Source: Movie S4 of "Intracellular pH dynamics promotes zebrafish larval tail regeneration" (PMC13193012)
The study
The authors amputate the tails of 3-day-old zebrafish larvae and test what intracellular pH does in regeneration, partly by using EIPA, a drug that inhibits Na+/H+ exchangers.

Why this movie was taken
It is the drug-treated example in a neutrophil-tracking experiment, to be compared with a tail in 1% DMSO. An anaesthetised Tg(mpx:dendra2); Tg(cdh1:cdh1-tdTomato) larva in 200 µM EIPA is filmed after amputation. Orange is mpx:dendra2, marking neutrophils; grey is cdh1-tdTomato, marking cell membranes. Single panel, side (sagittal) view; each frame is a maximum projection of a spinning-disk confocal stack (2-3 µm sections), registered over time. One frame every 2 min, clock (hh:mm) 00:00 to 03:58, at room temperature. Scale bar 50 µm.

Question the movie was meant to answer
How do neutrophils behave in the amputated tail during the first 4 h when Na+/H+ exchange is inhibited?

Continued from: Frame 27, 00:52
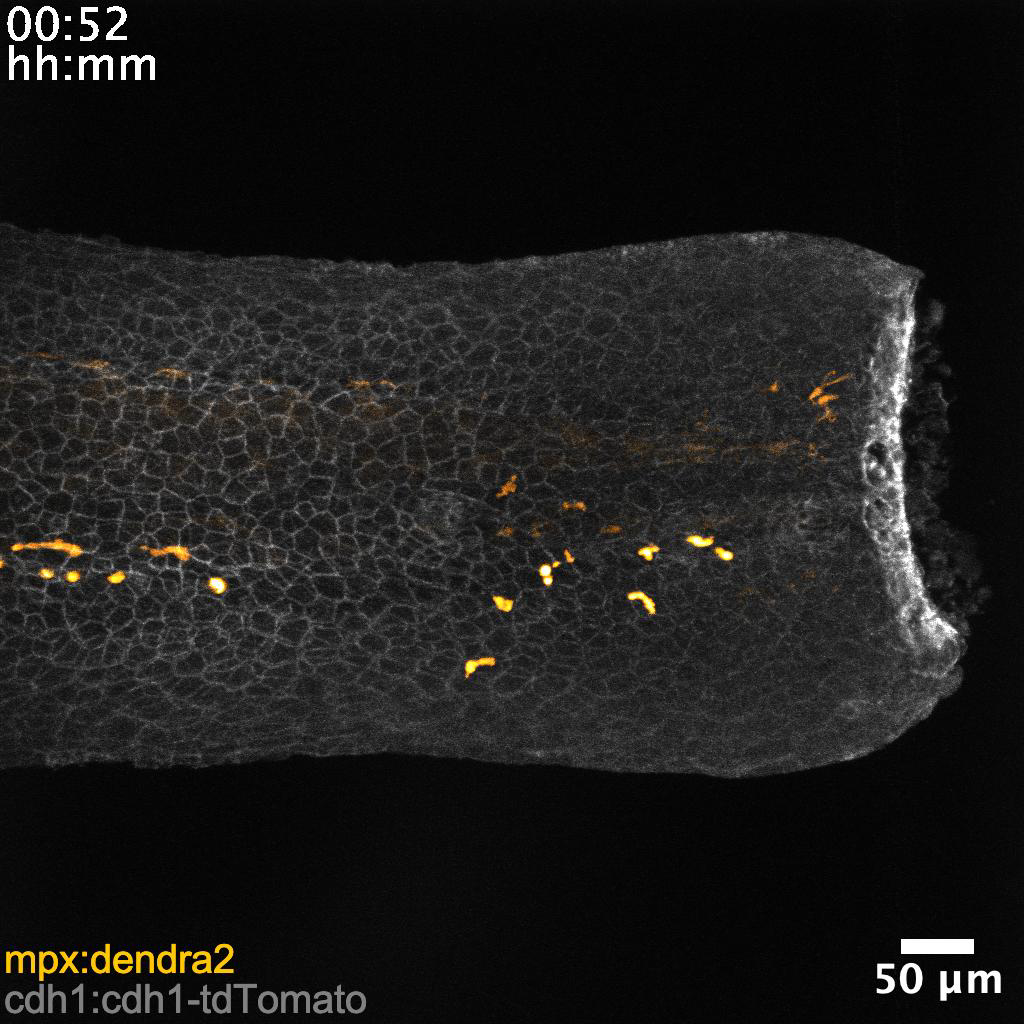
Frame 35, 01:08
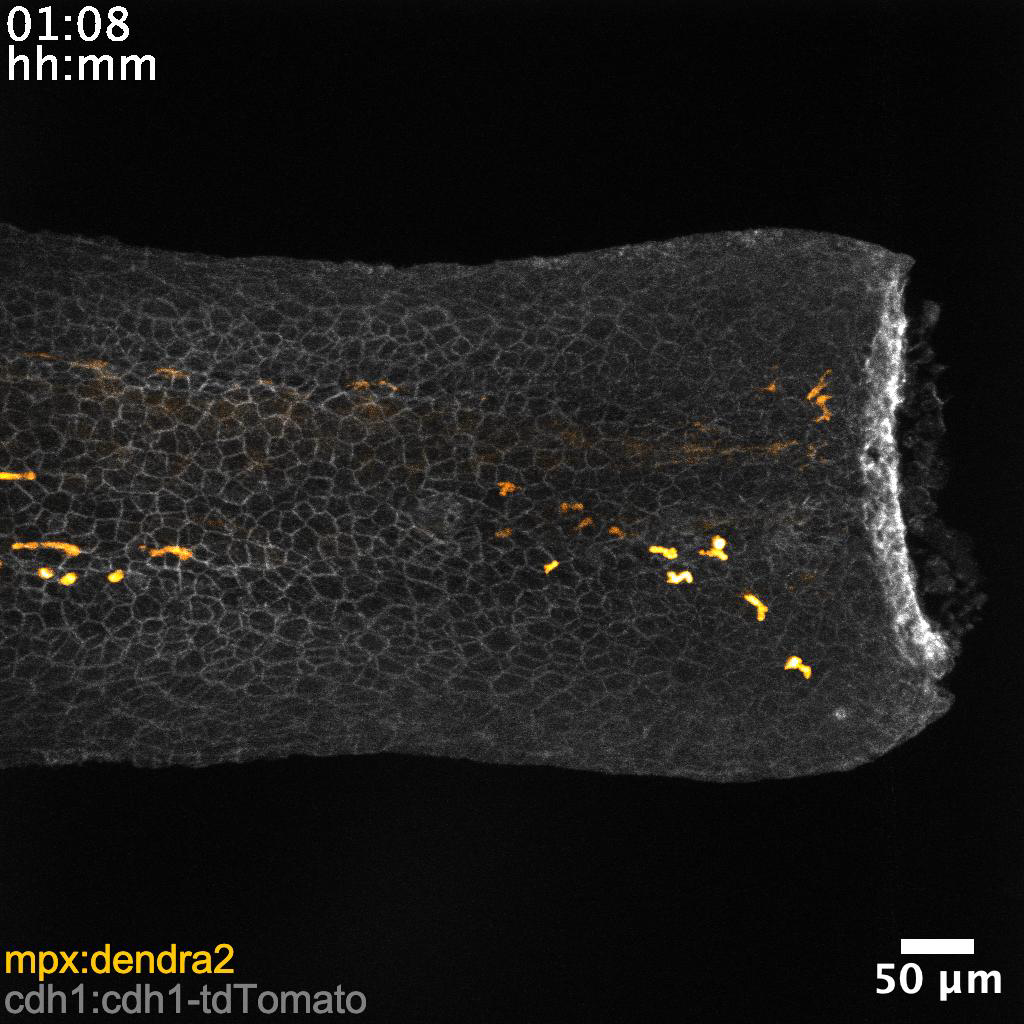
Neutrophils in the ventral fin now lead recruitment. The more ventral of the two late-mobilised cells crawls about 215-220 µm in 16 min (13-14 µm/min), overtaking every bright cell ahead and ending about 90 µm from the cut. Its outline branches repeatedly, as expected when competing protrusions steer a fast cell, so any loss of Na+/H+ exchange here has not prevented rapid, sustained migration.

Its former companion turns dorsally and overlaps the older fin neutrophil at 01:04. Two cells emerge. The one that crawls on tailward, gaining about 50 µm by 01:08, has the companion's speed and dimmer dendra2 signal; the brighter one, which stays beside the stalled cells, is probably the older fin neutrophil. Both late-mobilised cells have then passed the group that set out first. The leader and follower remain locked together about 120-125 µm from the cut. Position thus seems to matter: tissue barriers or competing cues along the midline side could hold cells, while the fin offers an easier path.

Round cells near the vessels still come and go within single intervals, consistent with circulation. The epidermal edge spreads further, from about 290 to 310 µm, while its dark spaces shrink, suggesting that the folded margin is relaxing and cells are repacking.

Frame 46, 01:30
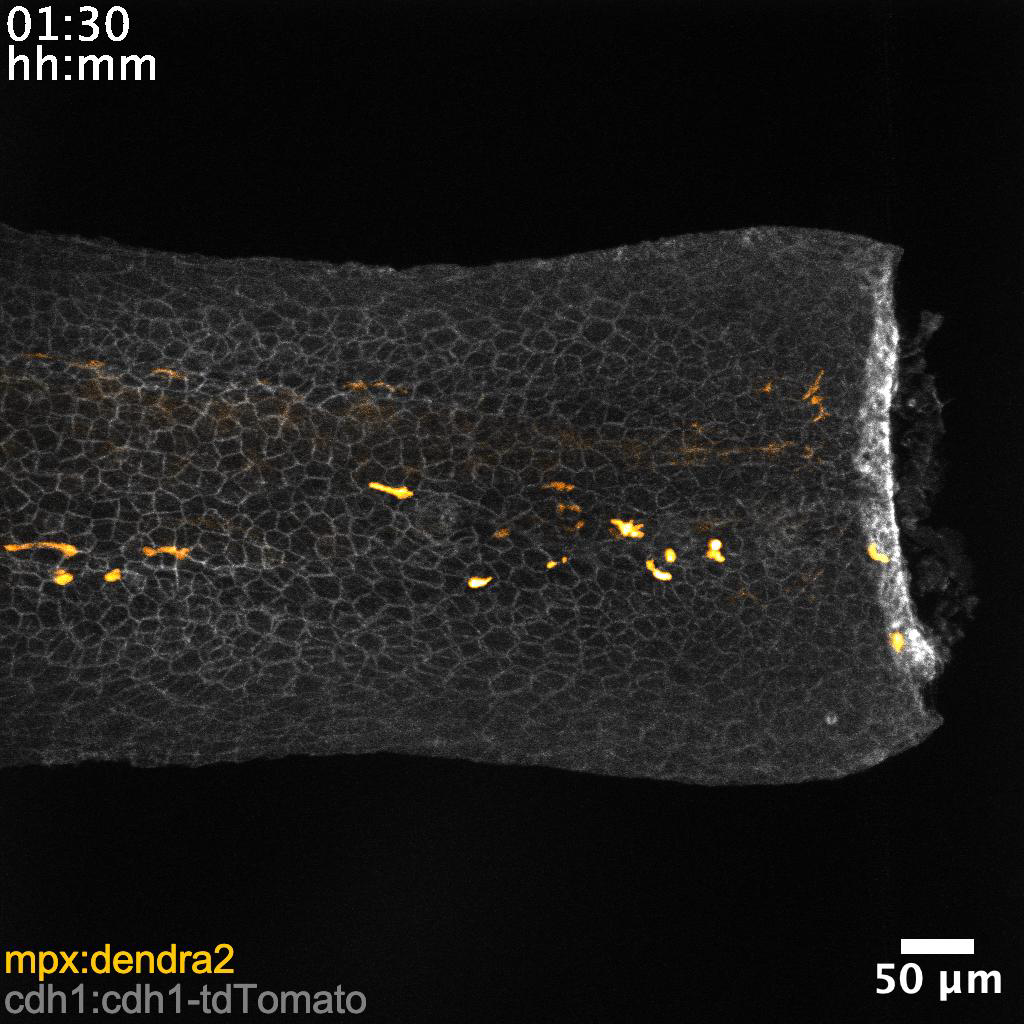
The first two neutrophils have now reached the wound margin, so in this tail the whole sequence of mobilising, navigating and arriving can be completed. The leading late-mobilised cell and the neutrophil following it through the fin, probably its former companion, crawl roughly 50-65 µm in the first 4 min (12-16 µm/min) and meet at the ventral corner by 01:16. They then switch from approaching to patrolling, moving dorsally along the E-cadherin-rich edge. By 01:30 they are about 60 µm apart, at least one having turned back ventrally. Locally high attractant or debris probably holds them there.

Recruitment is also reaching farther trunkward: a neutrophil entering from the trunk stays elongated and crawls about 260 µm in 22 min (12 µm/min) along the body axis. Another bright cell appears among the dim, deeper cells by 01:20, then advances about 60 µm, consistent with delivery by blood followed by crawling.

The midline-side cells remain stalled about 120 µm from the cut, changing shape without progress. Their motility is therefore not lost, which favours local confinement or competing cues. The epidermal edge continues to widen, to about 330 µm, and its dark spaces continue to shrink.

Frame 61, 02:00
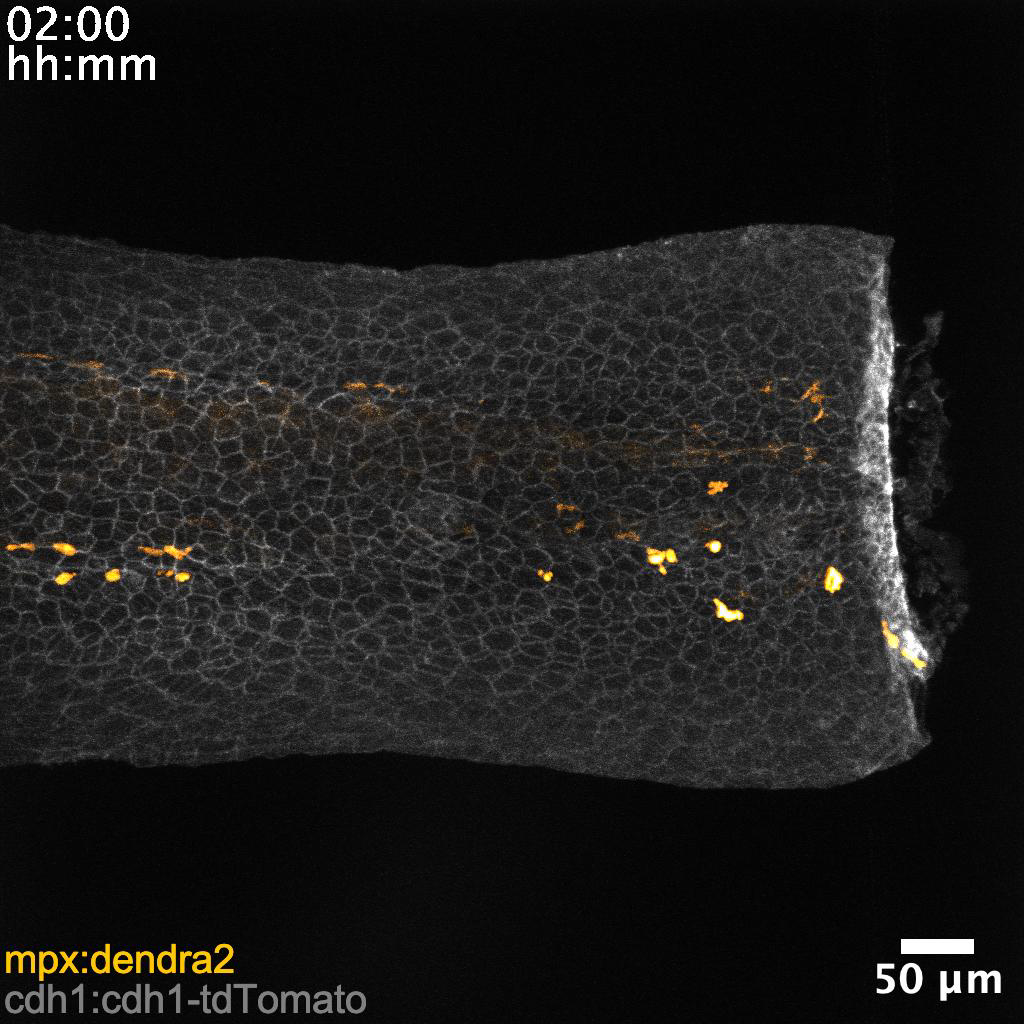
Neutrophils at the wound are now being retained as patrollers, while a third approaches from behind. Along the E-cadherin-rich edge, the first two arrivals converge from about 90 to 15 µm apart by 01:44, separate to about 90 µm by 01:50, and end near the ventral corner. Such reversals suit a local attractant plateau or contact with debris.

The bright cell from the trunk crawls about 13 µm/min to reach the stalled group by about 01:42. After a brief overlap, one neutrophil, probably the same cell, leaves the dorsal side of the group and accelerates tailward, reaching about 20 µm/min and lying 50 µm from the cut by 01:54. It almost drops from view at 01:56, then reappears ventrally and stands about 50 µm short of the cut at 02:00, so it is a new recruit, not a patroller backing away. Its passage along the midline side weakens the idea of a physical barrier there. Another neutrophil leaves the group ventrally into the fin by 01:56, while the round leader remains about 120 µm from the cut. A dim, probably deeper cell crawls about 110 µm tailward in 30 min, then slows level with that leader, so local cues may still hold some cells.

The epidermal margin widens to about 350 µm, its band thinner and its dark spaces nearly gone, consistent with repacking.

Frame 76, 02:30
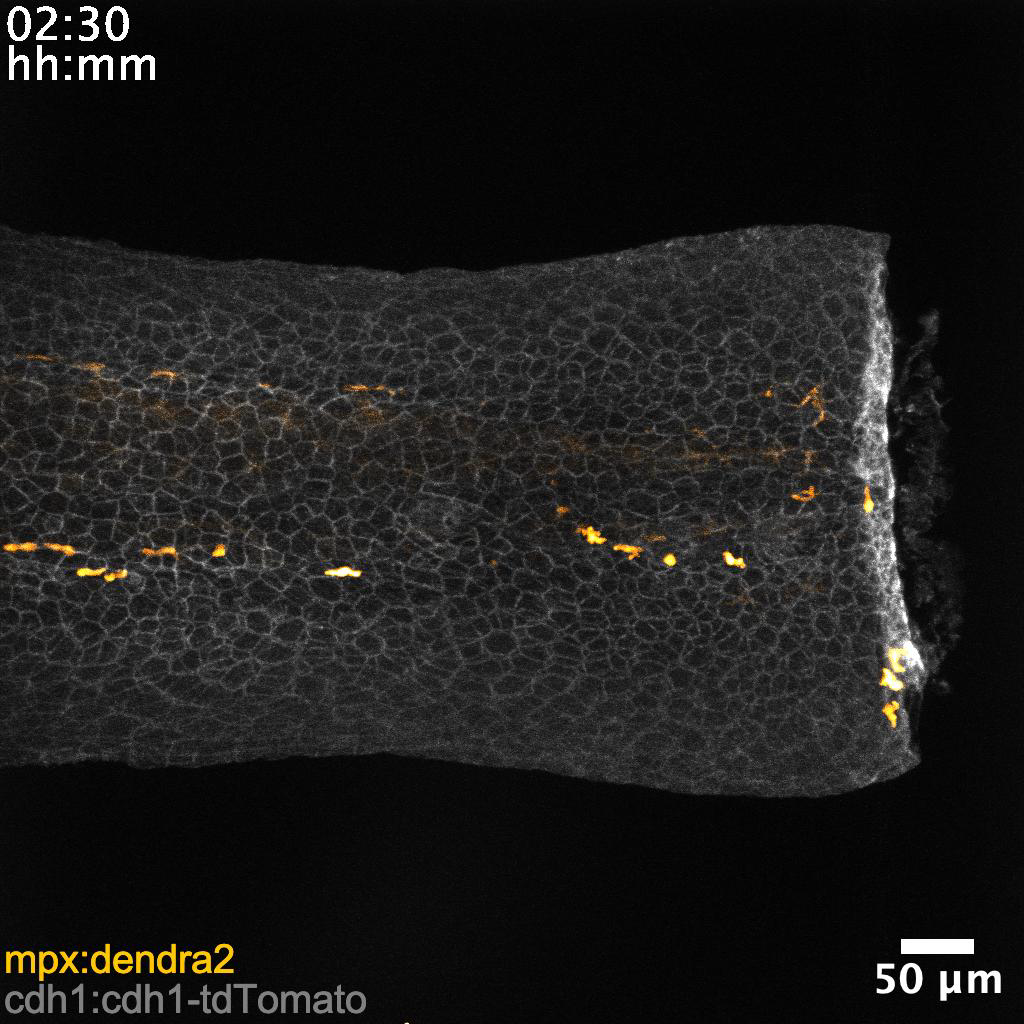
Neutrophil recruitment to the wound continues, doubling from two cells at 01:50 to four. The recruit that approached along the midline side joins the two patrollers, so three separate cells occupy the margin by 02:04. The neutrophil that left the stalled group through the fin follows, covering about 125 µm in 20 min, fastest at first (about 13 µm/min). One of the margin cells crawls about 90 µm dorsally along the E-cadherin-rich edge, then pauses near the midline. The others wander around the ventral corner and end close together there, perhaps held by local attractant or neutrophil-to-neutrophil signalling.

Behind them, guidance remains uneven. The dim, deeper cell gains about 60 µm and passes the round leader, so a barrier at that level is not general. The leader holds still until 02:24; by 02:30 a lobed cell slightly tailward suggests it has repolarised. Its neighbours spread trunkward instead, while another niche cell crawls tailward about 80 µm in 14 min.

The epidermal margin keeps spreading slowly, to about 365 µm, while crisp polygonal outlines become visible close behind it.

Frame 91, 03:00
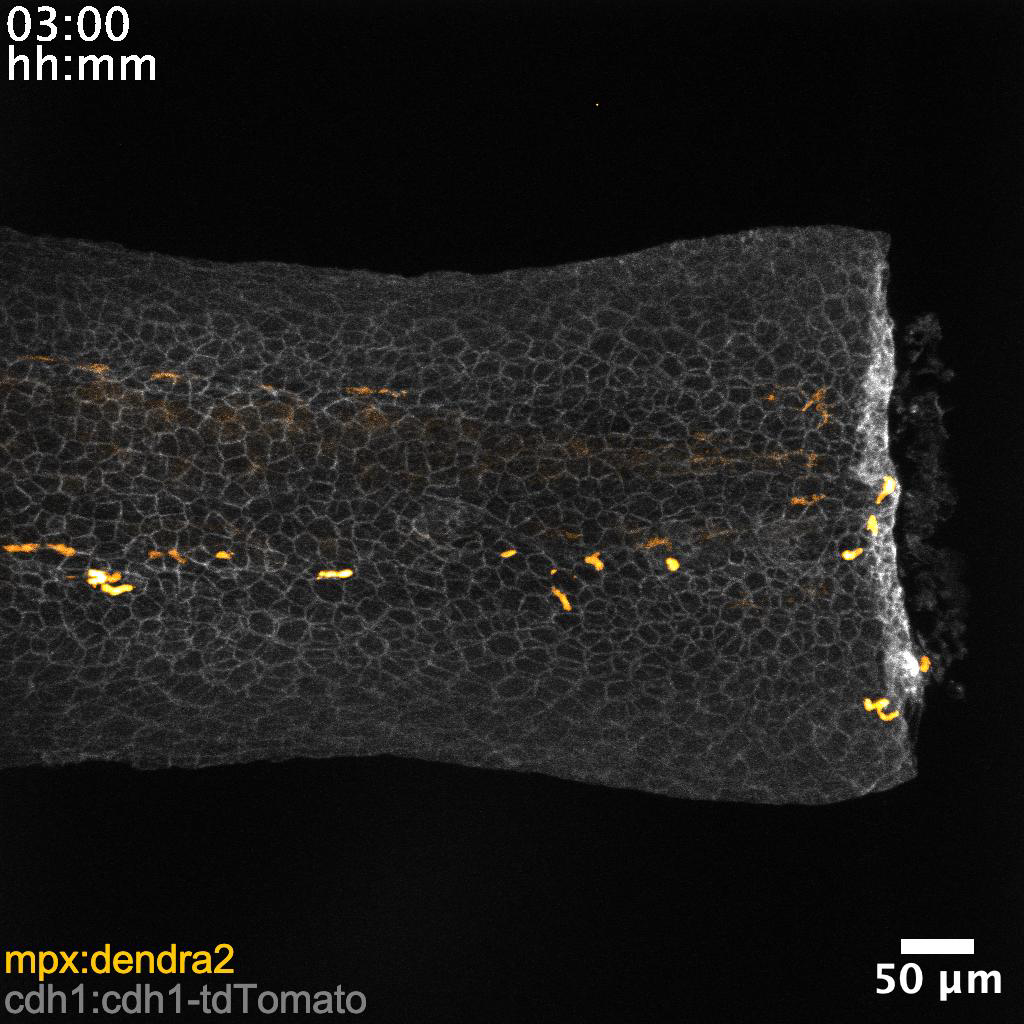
The leader, stalled about 120 µm from the cut for roughly two hours, finally breaks out. It gains only 24 µm by 02:44, then accelerates to about 5 µm/min and ends about 30 µm from the edge. Its confinement was therefore reversible; a shifting cue, tissue remodelling or slow repolarisation fits better than a fixed barrier.

At the wound, the ventral cluster disperses. One neutrophil patrols dorsally about 100 µm in 20 min and meets the midline patroller by 02:56, while another hugs the outer face of the E-cadherin-rich mass, probably probing debris there. A third stays ventral and extends trunkward. Contact therefore does not lock them in place, yet none has clearly left the margin.

Behind them, guidance still fails or competes: one neutrophil crawls about 55 µm trunkward and ventrally, while the round neighbour makes a brief excursion and returns.

The epidermal edge spreads only slightly, to about 370 µm, and steps outward near the midline patroller. Local folding could do this; so could notochord tissue pushing out, since in other zebrafish tail cuts notochord cells are forced out as a bead on the stump (PMC6167316).

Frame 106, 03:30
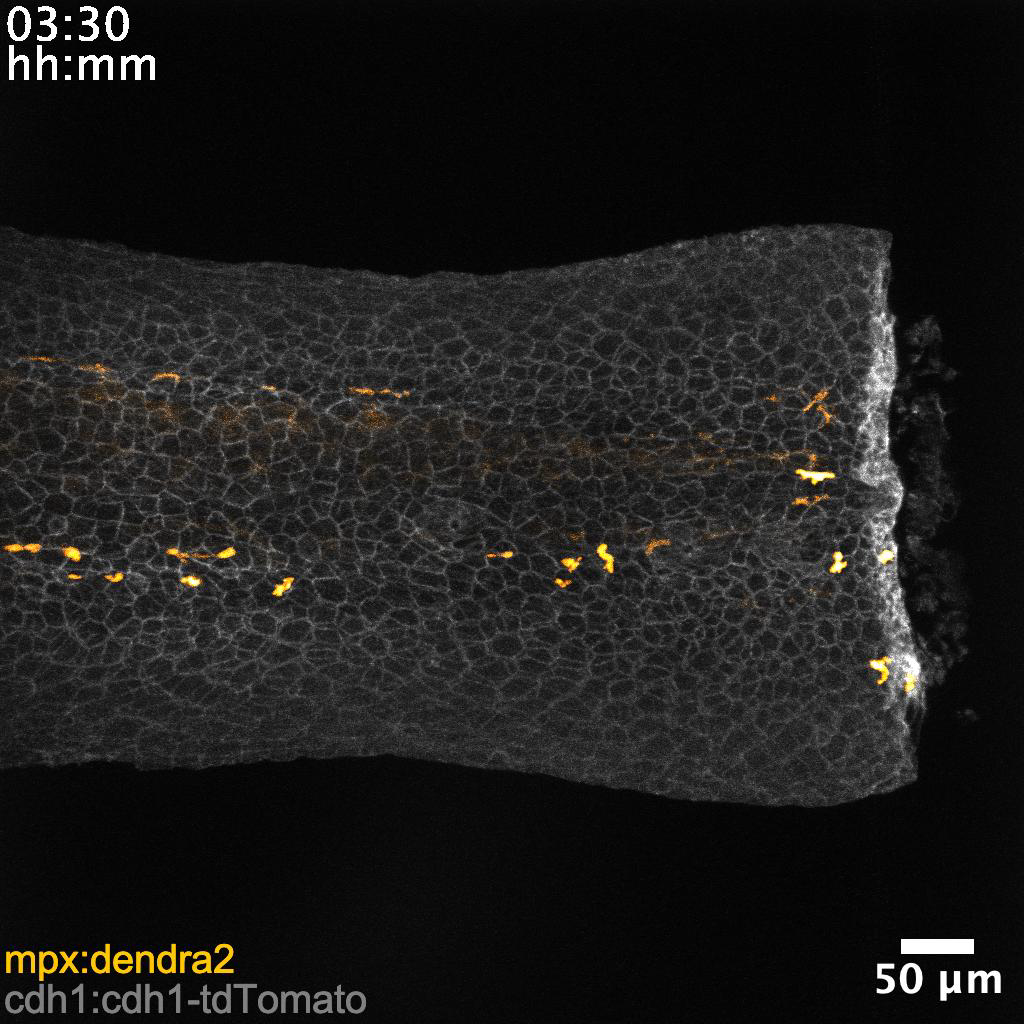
Neutrophil build-up at the wound has levelled off, and some cells now head away. The five bright cells near the cut at 03:00 are matched by five at 03:30. The midline patroller stays close to the E-cadherin-rich edge until 03:24, then elongates and crawls about 30-35 µm trunkward in 6 min, ending some 55 µm from the edge. This is the first clear departure from the margin, perhaps the start of reverse migration as local attractant falls, but it could also be a brief excursion. The ventral patroller makes just such a trip, backing off by 03:16 and returning by 03:30.

The former leader dwindles to a speck by 03:08, and a lobed cell stands near that place, about 35 µm short of the cut, by 03:30. It could be the leader returning from outside the imaged depth, but this is not proven.

Farther back, the long-stalled round neighbour finally polarises after 03:20, yet crawls about 35-40 µm trunkward, so motility has returned without wound-directed guidance. Clustered niche cells spread along the body axis, but none reaches the wound.

The epidermal edge has almost stopped spreading, at about 375 µm, with a small bulge at the midline step.

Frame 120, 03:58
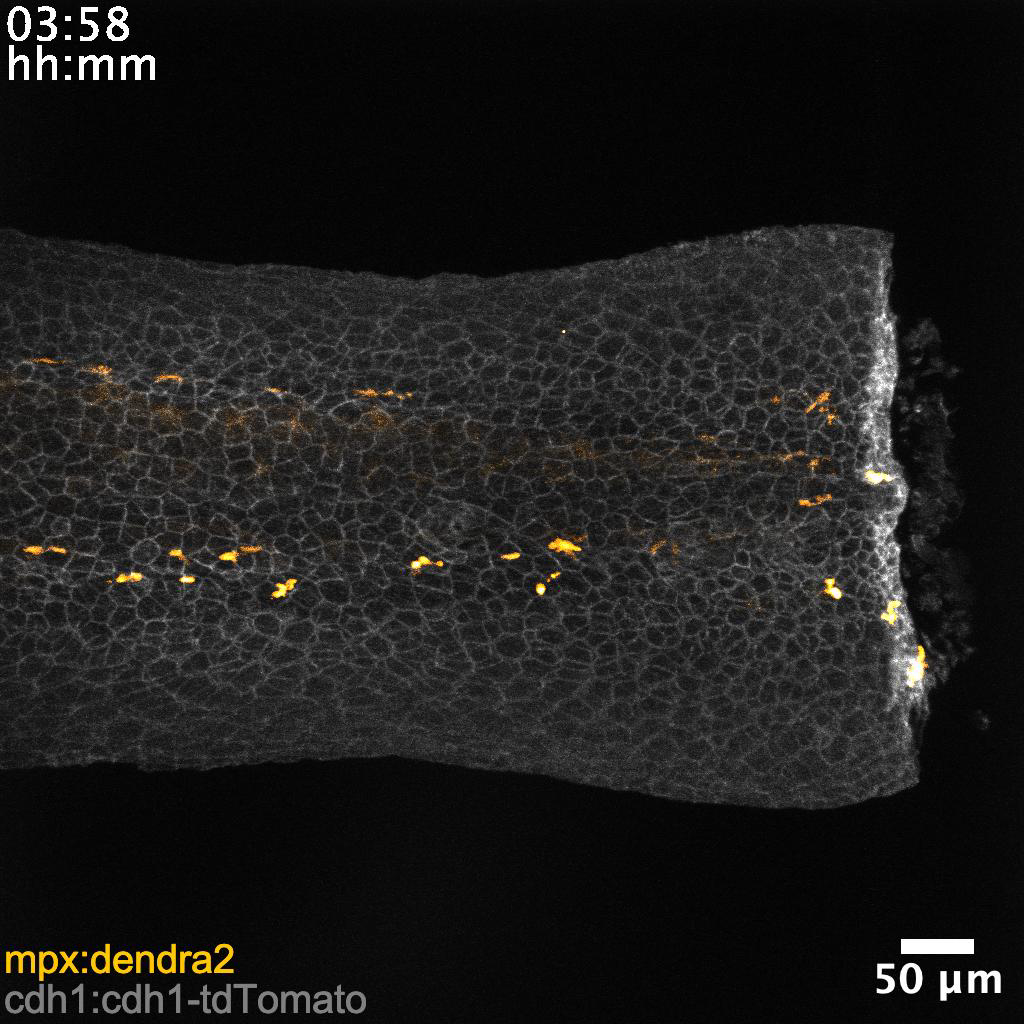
Neutrophil numbers at the wound stay on a plateau: five bright cells are near the cut at 03:30 and five at 03:58, and no new cell arrives from the niche. The midline cell crawls trunkward to about 110 µm from the edge by 03:44, then reverses, covering about 100 µm in 14 min to reach the E-cadherin-rich margin. The departure reported at 03:30 was therefore a wide excursion, not the start of reverse migration, and the wound cue probably still attracts cells. The lobed cell joins a patroller at the edge by 03:40; by 03:54 one of the pair has backed off about 50 µm. The two ventral cells also separate and regroup.

Farther back, a long-stalled cell polarises late and moves about 35 µm trunkward. A bright cell near the vessels stays in place from 03:48, perhaps having stopped after transport. The epidermal edge is nearly steady at about 375 µm, close to its width at the start.

Over four hours, crawling, arrival and return all remained possible, but recruitment was selective; a single tail cannot show whether EIPA reduced it.

